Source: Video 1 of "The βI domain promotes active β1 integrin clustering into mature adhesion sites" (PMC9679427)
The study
Integrins are surface receptors that attach cells to the extracellular matrix. The authors add monoclonal antibodies that recognise different parts of the active form of β1 integrin to living primary human umbilical vein endothelial cells, and examine integrin organisation, adhesion sites, uptake and migration.

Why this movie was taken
It is the single-antibody condition, for comparison with a movie in which cells first receive a second antibody. Cells on gelatin-coated glass were kept at 37°C and given antibody 9EG7 tagged with Alexa Fluor 488 (green) alone, at 10 µg/ml in the medium. 9EG7 binds the I-EGF2 domain, in the lower leg of active β1 integrin, so green reports where the antibody is. No other structure is labelled. Single-panel confocal time-lapse with a 63× objective; the printed clock, apparently min:s, runs from 01:12 to 09:57. The caption gives 10 min of treatment. Scale bar 20 µm.

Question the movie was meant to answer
Where does 9EG7 bind on living endothelial cells, and does its distribution change over time?

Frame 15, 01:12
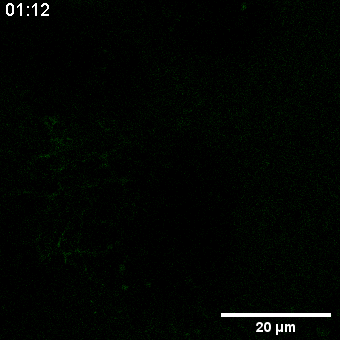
Endothelial cells hold on to their matrix through β1 integrins, αβ receptors that link extracellular ligands such as fibronectin and collagen to actin through talin and kindlin. From other work, the bent, inactive receptor buries the I-EGF2 region in its lower leg; extension exposes it, and ligand and actomyosin force help keep it exposed. Active receptors gather in focal adhesions and in elongated fibrillar adhesions, and are continually internalised and recycled. 9EG7, supplied in the medium, can reach only surface receptors with that epitope open, and must diffuse under the cell to reach those facing the gelatin. The experiment asks where it binds, and whether bound receptors then stay, cluster or move inside.

The recording opens at 00:00 on cells that show only a few faint dots, probably autofluorescence. Unstructured haze rises from about 00:36, as free antibody probably arrives; by 01:06 dark zones in it suggest cell bodies excluding antibody. At 01:12 binding has barely begun. 9EG7 marks a few thin streaks and small patches within one area, some several micrometres long, so a little active β1 is accessible there. They could be fibrillar adhesions, but cell margins or retraction fibres are possible, since no adhesion or membrane marker is present. Elsewhere, including the close-up, there is still only haze. Uptake cannot be judged yet.

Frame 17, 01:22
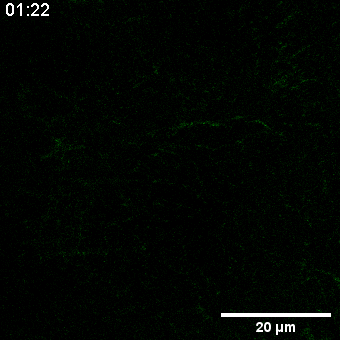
9EG7 is now reporting active β1 at more places, and from 01:17 to 01:22 it strengthens where it already sits. A segmented arc nearly 20 µm long, a fainter line running a few micrometres beside it, and a patch of short oblique streaks all become clearer without moving. Fixed sites that gain signal fit antibody from the medium finding more open I-EGF2 epitopes on receptors already held in place, though part of the gain could be focus still settling.

The arc's first appearance, between 01:12 and 01:17, is probably not binding: the broad haze and its dark zones vanished in the same step, as if the optical section had dropped to the cells' underside across the whole field. The 01:12 streaks belong to that same layer. A branched figure and a long line among them lie in the same places at 01:22, so at 01:12 a tilted section probably touched the underside only on that side, and the arc's side was still above it. The arc could be a cell margin or a row of peripheral adhesions. No uptake into vesicles is evident.

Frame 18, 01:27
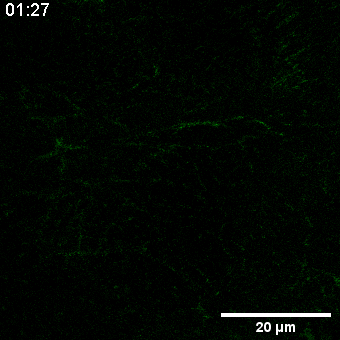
9EG7 keeps accumulating on receptors that were already in place, and the pattern now resolves further. A branched figure, already visible at 01:22, holds its position while its two arms, each about 4 µm long, sharpen and a third becomes distinct. The long arc and the line beside it have not moved, and the oblique patch now reads more clearly as roughly parallel streaks.

Several micrometres of a new arm in 5 s is probably too fast for adhesion growth, since in other cells adhesions assemble over minutes. More likely, antibody is filling open I-EGF2 sites along existing structures, although the gain is close to the noise and focus may still contribute. The parallel streaks suit adhesions aligned with actin bundles, probably under tension. The branched figure could instead be where cell margins meet, or a cluster of adhesions pointing different ways. No labelled puncta can be seen leaving these sites, so uptake remains undetected.

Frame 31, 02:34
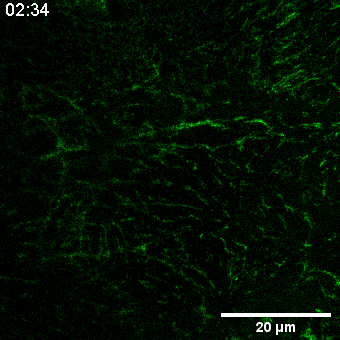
9EG7 has now found active β1 integrin across much of the cells' adhesive surface. Between the long arc and the lower edge of the field, where almost nothing showed at 01:27, dozens of separate streaks a few micrometres long have emerged, some straight and some curved. Most gain signal in place over about a minute without visibly sliding or elongating, so antibody is probably filling open I-EGF2 sites on existing adhesions. Their slender shape suits fibrillar adhesions, and the parallel set, now denser, suits adhesions aligned with actin bundles.

The arc and the neighbouring line, now nearly continuous, converge at one end around an unlabelled strip, which favours facing cell margins or a narrow gap. These sites led and the scattered streaks followed, perhaps because antibody reaches receptors beneath the cells more slowly, or because smaller clusters take longer to clear the noise. The gain slows to a plateau from about 01:50 to 02:29, then every region brightens together by roughly 60% in one 5 s step. Binding would hardly pause and then jump everywhere at once, so the step is probably optical and hides how far binding has really gone. No puncta can be followed moving away, so uptake remains undetected.

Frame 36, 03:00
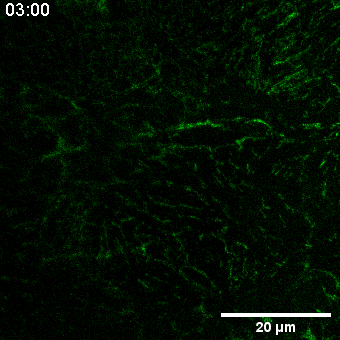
The active β1 integrins marked by 9EG7 stay in place over these 26 s, and the pattern has stopped spreading visibly. The arc, its facing line, the branched figure and the larger parallel streaks keep their positions and shapes, and the unlabelled strip between arc and line neither opens nor closes. If that strip is a gap between cells, its margins are not measurably protruding or retracting. Such stability suits receptors anchored to matrix and actin, whose adhesions in other cells usually remodel over minutes.

The weaker signal at 03:00 is probably focus drift rather than antibody release or integrin uptake: it fades abruptly after 02:55 and across most of the field, with many of the faintest streaks dropping out together. One possible exception is a band of short streaks bordering the parallel set, which looks somewhat denser from 02:49, perhaps from continued binding. A binding plateau cannot be judged through this dimming, and no puncta can be followed leaving the adhesions.

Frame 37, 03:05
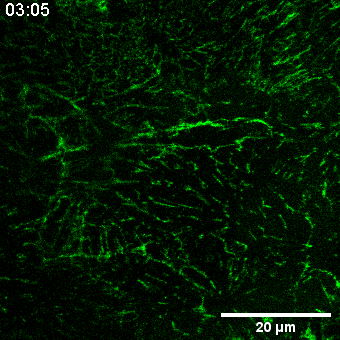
The endothelial cells have kept their 9EG7-bound active β1 integrins at the same sites. The streaks that faded at 03:00 return within 5 s with the same positions and shapes, which supports the focus explanation. Antibody release, or integrin uptake and return, would hardly restore the same pattern so fast. The signal also overshoots, to about 1.6 times its 02:55 level. The gain is uneven: adhesions on the branched-figure side roughly double, while the large parallel streaks and those beyond the arc's end rise by about half. A tilted or uneven optical section explains this better than a burst of binding.

With the section improved, active β1 proves widespread there too. The line facing the arc continues about 8 µm toward the branched figure, over a trace already faintly present, so it has not grown. Nearby, short parallel streaks meet a longer line at steep angles, perhaps adhesions or retraction fibres along a cell margin, though without a membrane marker this is a guess. No puncta can be followed inward, so uptake remains undetected.

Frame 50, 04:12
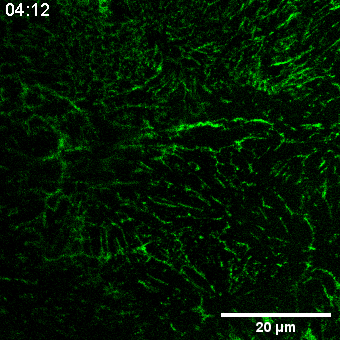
The endothelial cells are still exposing active β1 to 9EG7, and the gain is now local rather than general. Along the border of the large parallel set, short streaks become denser from about 03:36 and stay so. Faint streaks a few micrometres long also emerge by 03:51 in the region between this set and the arc. This supports continued binding there, as suspected at 02:49, although new adhesion assembly is possible over a minute. The branched-figure side ends dimmer after fluctuating, so uneven focus remains a third explanation.

Some adhesions are also moving. The lower streaks of the parallel set slide about 0.4 µm along their own length, away from the sparsely labelled band beside the arc, and the end of a curved line well beyond the fork shifts about 0.7 µm. The arc, the unlabelled strip and the line met by short streaks stay within about 0.1 µm, so this is not stage drift; actomyosin pull on those adhesions is a likely cause. A chain branching from the line facing the arc and a forked trace beyond the arc's end now read as lines, probably as antibody fills weakly labelled stretches, though clustering cannot be excluded. No puncta can be followed inward, and uptake remains undetected.

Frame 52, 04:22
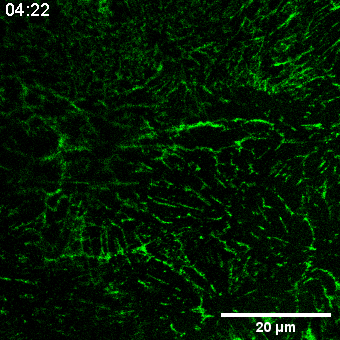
The endothelial cells keep their 9EG7-bound active β1 integrins in the same adhesions over these 10 s. The signal dips at 04:17 and recovers by 04:22 with positions and shapes preserved, so focus probably moved rather than receptors. The recovery overshoots around the line met by short parallel streaks, while the opposite side of the field, beyond the arc, stays slightly dimmer or more diffuse, as a shifting, uneven section would produce. This strengthens the focus explanation for the dimming near the branched figure at 04:12.

The sharper section shows that this line runs almost continuously through a star-shaped node into a segmented chain. Faint short streaks also appear on its far side, so adhesive membrane probably lies on both sides. That would suit a border between neighbouring cells better than a free edge trailing retraction fibres, though adhesions within one cell remain possible. No labelled puncta can be followed inward, and 10 s is too short to exclude slow uptake.

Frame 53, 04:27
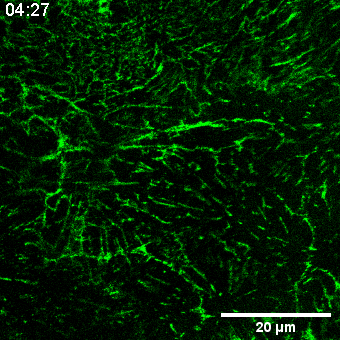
The endothelial cells reveal a far more extensive network of active β1 integrin on the branched-figure side, most of which was probably already labelled. Within 5 s, blurred traces there sharpen in place into continuous lines, while the large parallel streaks and the arc's far end soften or dim. Opposite changes across one field fit a tilted section moving through focus, and confirm that the dimming there at 04:12 was largely optical. Neither integrin clustering nor a burst of binding need be invoked.

Beyond the branched figure, 9EG7 outlines a mesh of short, curved and branching segments, unlike the aligned streaks across the field. Adhesive organisation therefore differs between regions: the mesh may be fibrillar adhesions following matrix fibrils, possibly fibronectin, where receptors experience less uniformly directed tension. The branched figure's arms also extend into longer curved lines, so it is probably a node in a larger network or a meeting of cell margins rather than an isolated cluster. Some dots lie among the mesh, but none can be followed as a moving vesicle, so uptake remains undetected.

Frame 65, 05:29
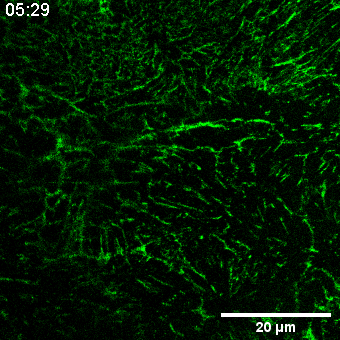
The endothelial cells keep their active β1 integrins in the same general network for another minute, but part of it is moving. The lower streaks of the large parallel set slide a further 0.4 to 0.5 µm along their own length, away from the sparsely labelled band beside the arc, while the brightest streak of the set holds. Matrix-bound integrins drawn along by contractile actin would move this way. At the border of the set, the row of short streaks seen around 03:40 now reads as a compact bright patch, perhaps adhesions drawn together, though focus contributes.

On the branched-figure side, 9EG7 signal fades gradually, mostly after 04:58, yet the figure, the curved lines and the mesh keep their layout. Over the same period the parallel streaks sharpen and brighten, so the tilted section has probably drifted back. Uniform bleaching or general antibody loss would not brighten one side, though local bleaching or receptor loss could add to the fading.

The arc and its facing line have now held position for about four minutes, with the unlabelled strip neither opening nor closing. Bound antibody has therefore not dispersed these sites, as expected if receptors remain tethered to matrix and actin. No puncta can be followed leaving the fading region, so its dimming is not evidence of uptake.

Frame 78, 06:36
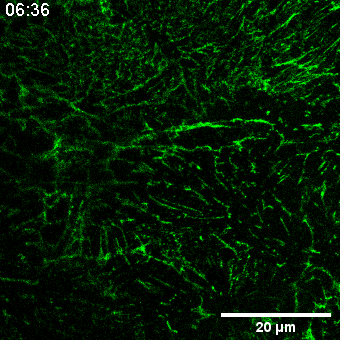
The endothelial cells keep the arc, its facing line and the line met by short streaks anchored, but rearrange adhesions at two other places. The lower streaks of the large parallel set slide another 0.4 µm or so away from the sparsely labelled band, with little change in signal. On the other side, the centre of the branched figure shifts by about 0.5 µm away from the arc, and the arm on its far side fades to haze after 06:00.

This is probably a real, slow displacement: sites between and around the two moving groups stay within about 0.1 µm, which neither stage drift nor a simple change of focus would give. Actomyosin pulling on adhesions, or a shifting cell margin, could produce it; without an actin or membrane label the two cannot be separated. The fading of the arm is less certain, because this side has repeatedly gone in and out of focus.

The end of the facing line resolves into a fork by about 06:00 and keeps it. Overall gain has slowed, which suits antibody binding nearing a plateau, though focus drift prevents a firm reading. The fading arm releases no puncta that can be followed, so uptake remains undetected.

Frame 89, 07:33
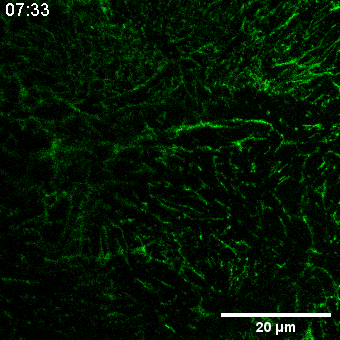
The endothelial cells keep most active β1 integrins in the same adhesive network, while the slow rearrangement on both sides continues through these 57 s. The centre of the branched figure moves roughly another 0.4 µm away from the arc and its far arm has shortened to a stub. The lower parallel streaks slide about 0.3 µm further in the opposite direction. Both movements keep their direction through swings in focus, which strengthens the view that they are real. Adhesions under pull in different parts of one cell, or in neighbouring cells, could move apart like this.

The signal swings are a separate matter. 9EG7 dips by 06:46, partly recovers by 07:02, then weakens again toward 07:33 while the layout persists, so focus drift is the likelier cause. At 07:33 the slanted streaks and finest lines blur into haze, yet the star-shaped node and the paired short streaks beside it remain recognisable in place. The arc does not shift. Bleaching or slow receptor loss could add to the dimming, but neither can be separated from focus here. The fading lines yield no puncta that can be followed, so uptake remains undetected after more than six minutes.

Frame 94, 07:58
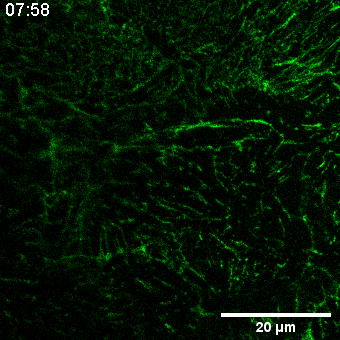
The endothelial cells hold their 9EG7-bound active β1 integrins in the same adhesions over these 25 s; the slow displacements seen earlier are too small to follow in so short a time. The signal recovers somewhat by 07:38, holds until 07:53 and weakens again across the field by 07:58, without a change in layout, so the weaker signal at 07:58 suits focus drift better than receptor loss.

The arc, its facing line and the fork beyond the arc's end keep their shapes. A thin beaded trace links arc and fork throughout, so they may belong to one cell margin. Between the arc and the large parallel streaks, a sparsely labelled band persists, so active receptors are not visibly spreading into it. The few isolated dots there stay in place from frame to frame, which suits small adhesions better than moving endosomes, although a stationary vesicle would look the same. Uptake remains undetected.

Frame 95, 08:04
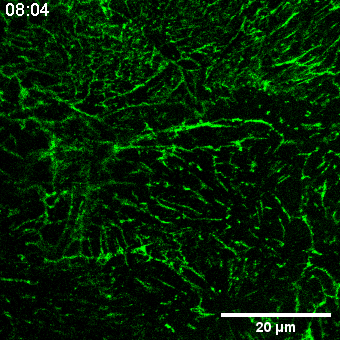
The endothelial cells have kept most of the active β1 network on the branched-figure side, which had only drifted out of view. Within 6 s its signal roughly doubles and hazy traces sharpen in place into continuous curved lines and mesh, while the large parallel streaks gain about a third. New binding or integrin clustering would hardly act so fast, so a tilted section has probably returned to focus. The bleaching or receptor loss offered at 05:29 and 07:33 is therefore, at most, a minor contributor to that fading.

The recovered section also allows a fair comparison with 04:27. The curved lines and mesh lie where they did, but the branched figure does not: its centre sits a little over 1 µm farther from the arc and it now reads as an upright streak without its clear far arm. Its displacement is therefore not an effect of focus.

The arc and its facing line meet at a node and nearly close around the unlabelled strip at the far end. A narrow gap between cells remains plausible, but a slender cell process outlined by adhesions would look similar. Beside the line met by short streaks, thin lines several micrometres long run roughly parallel to them, possibly fibrillar adhesions or retraction fibres. No puncta can be followed inward, so uptake remains undetected.

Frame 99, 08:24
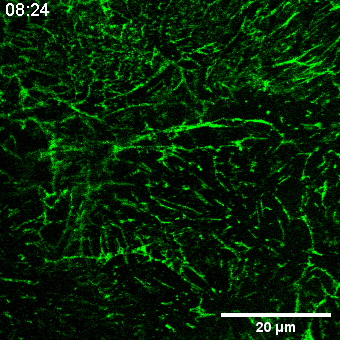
The endothelial cells hold their active β1 integrins in the same adhesive network for another 20 s, with no visible assembly, sliding or loss. With the branched-figure side now staying in view, its curved lines and mesh keep their layout, and the small differences in 9EG7 signal are no larger than the flicker between neighbouring frames. This supports the view that the earlier fading there was mostly optical.

One zone stays diffuse even while the lines around it are sharp: the area between the node where arc and facing line meet and the bright upright streak, the displaced remnant of the branched figure. Its receptors may lie on membrane slightly above the basal adhesions, for instance where cell margins overlap, or in clusters too small and dense to resolve. As the streak has moved away from the node, the haze could also mark membrane or receptors drawn out behind it, which is a guess. Without a membrane marker these cannot be separated. No puncta can be followed leaving the haze or the adhesions, so uptake remains undetected, although slow or sparse uptake could be missed.

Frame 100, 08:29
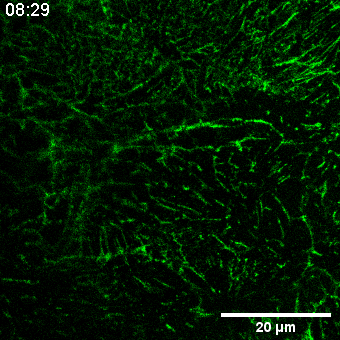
The endothelial cells keep their active β1 integrins in the same adhesive network over these 5 s. On the branched-figure side, 9EG7 signal falls abruptly by more than a third and fine mesh sinks into haze, yet the upright streak, the node where arc and facing line meet, and the longer curved lines stay in place. The large parallel streaks dim too, but only by about a tenth, and remain sharp. Receptor release or internalisation would hardly strike mainly one side of the field within seconds, so the tilted section has probably drifted again.

The diffuse zone beyond the node dims along with the lines around it instead of sharpening. This shift therefore gives no support to receptors on higher membrane there, but the direction of drift is unknown, so that idea is not excluded. No puncta can be followed leaving the dimmed adhesions, and uptake remains undetected.

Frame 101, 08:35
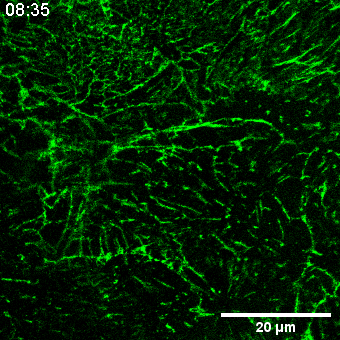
The endothelial cells never lost the active β1 integrin that faded at 08:29. Within 6 s, 9EG7 again outlines the upright remnant of the branched figure, the long curved lines and the surrounding mesh, in the same positions as at 08:24. The signal on this side almost doubles, while the large parallel streaks and the short streaks beside them gain only slightly. This unequal recovery again fits a tilted section returning to focus; new binding or integrin clustering would hardly rebuild the same network so quickly.

The diffuse zone beyond the node brightens too, and a few faint strands now run through it from the node and the upright streak. Part of its haze is therefore probably sparse, fine adhesions, although some stays unresolved and receptors on slightly higher membrane remain possible. Near the line met by short streaks, thin lines several micrometres long reappear in the 08:04 layout, so these attachments have persisted for at least half a minute, whether fibrillar adhesions or retraction fibres. No puncta can be followed inward, so uptake remains undetected.

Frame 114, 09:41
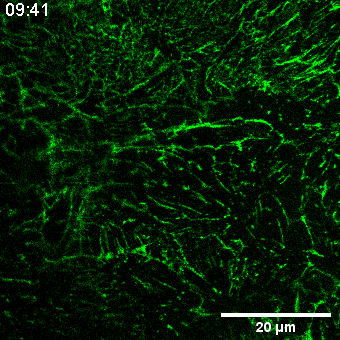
The endothelial cells keep most active β1 integrins in the same adhesive network for another 66 s, with some slow sliding. The lower parallel streaks move roughly 0.3 to 0.4 µm further along their length, and one streak in the group between the fork and the curved line beyond it shifts about 0.3 µm, while the arc, its facing line and the line met by short streaks do not measurably move. The upright remnant of the branched figure creeps about 0.2 µm further from the arc.

On that side, 9EG7 signal weakens progressively after about 09:16, by roughly a quarter at 09:41, while the curved lines, the node where arc and facing line meet, and the diffuse zone stay in place. The parallel streaks keep their signal and look marginally sharper, so a tilted section has probably drifted toward them; some bleaching or receptor loss could still contribute.

Between the fork and the line met by short streaks, a cluster of faint marks now reads as short beaded streaks. This is probably sharper focus, though continued binding or small local remodelling is possible.

More than eight minutes of bound antibody have not dispersed these adhesions, which suits receptors tethered to matrix and actin. No puncta can be followed inward, so uptake remains undetected, but slow or sparse uptake, or uptake above this section, is not excluded.

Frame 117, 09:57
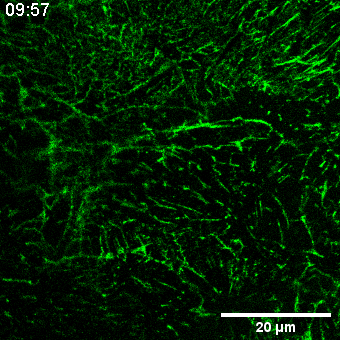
The endothelial cells end the recording with their active β1 integrins in the same adhesions, and nothing in these last 16 s exceeds the flicker between frames. A thin curved line running from the branched-figure side to just above the arc reads as more continuous, but it was already traceable at 09:41, so sharper focus is more likely than growth or new clustering.

Over the whole movie, 9EG7 marked one lasting pattern: parallel streaks, a curved mesh, and lines that may be cell margins. Labelling grew mostly early, as antibody probably filled open I-EGF2 sites, and later swings in signal were mostly focus. The pattern was not fixed everywhere, however. The arc, its facing line and the line met by short streaks stayed put, while the lower parallel streaks slid about 2 µm since 03:05 and the branched figure moved about 1.5 µm since 04:27. With 9EG7 alone, bound receptors therefore remain in adhesions without general dispersal, and some of those adhesions keep moving, as expected of receptors coupled to both matrix and contractile actin. No puncta could be followed inward, but slow uptake or uptake above this section is not excluded. Without an adhesion marker, calling the streaks fibrillar adhesions remains an inference from shape.

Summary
Endothelial cells grip their matrix through β1 integrins, which link it to actin. From other work, receptor extension exposes the I-EGF2 epitope that 9EG7 binds. Free antibody reached the field from about 00:36, and at 01:12 a few streaks were marked. By 02:34 9EG7 had labelled dozens of separate streaks, and by 03:05 most of the later pattern was recognisable: aligned streaks, a mesh, and an arc facing a second line. Antibody probably filled open epitopes on existing adhesions; slower local gains continued, for example around 03:36 to 04:12. Sudden steps and fading, as at 02:34, 03:05, 04:27, 08:04 and 08:29 to 08:35, were mostly optical.

Many adhesions stayed in place to 09:57: the arc, its facing line, the fork and the line met by short streaks moved by only about 0.2 µm or less after 03:05. Others moved. The lower streaks of the parallel set slid about 2 µm along their own length after 03:05, roughly 0.3 µm per minute. The branched figure moved about 1.5 µm the other way between 04:27 and 09:41, lost its clear far arm and became the upright streak. Streaks between the fork and the curved line beyond it shifted, and one lengthened from about 3 to 5 µm. Stage drift and focus cannot explain movement in different directions beside stationary neighbours. No puncta could be followed inward.

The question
The movie answers it largely. 9EG7 binds in slender streaks, curved lines and a mesh, probably on the matrix-facing side (03:05, 08:24, 09:57). In other work, active α5β1 in endothelial cells lies mainly in fibrillar adhesions, and fibronectin is laid down beneath them (PMC5122980). Shape suits that here, but no adhesion or membrane marker confirms it, and some lines may be cell margins. The distribution changes mainly by fuller labelling early on (01:12 against 03:05); afterwards labelled adhesions persist while some slide and remodel locally. No general dispersal, large-scale clustering or uptake is visible. In the authors' companion movie of 12G10 alone, moving puncta do appear within minutes, so vesicles of that kind should have been noticed here. Focus drift and a single section could still hide slow or sparse uptake, and the movie alone cannot show what a second antibody alters.

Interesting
1. The lower parallel streaks and the branched figure move apart. In other cells, fibronectin-bound α5β1 translocates from peripheral to central adhesions under actomyosin tension (PMC9462884), so sliding fibrillar adhesions are a good candidate; moving cell margins are another. Confidence in the movement is high, in its cause moderate. Labelled actin and tensin with a membrane dye, with and without myosin inhibition, would test this.

2. Short segments between the arc and the line met by short streaks became a nearly continuous straight line about 6 µm long by about 06:30, kept to 09:57. Integrins may be joining into longer fibrillar adhesions along matrix fibrils, or antibody may be filling gaps. Confidence in remodelling is low to moderate for this line, higher where streaks visibly slide. Tagged tensin and labelled fibronectin would help.

3. Arc and facing line enclose a persistent unlabelled strip. It could be a gap between cells or a slender process outlined by adhesions; confidence in either is low. VE-cadherin and membrane labelling would distinguish them. Because 9EG7 itself stabilises active β1 (PMC11861568), a tagged integrin filmed without antibody would show whether the stability and the sliding are native.

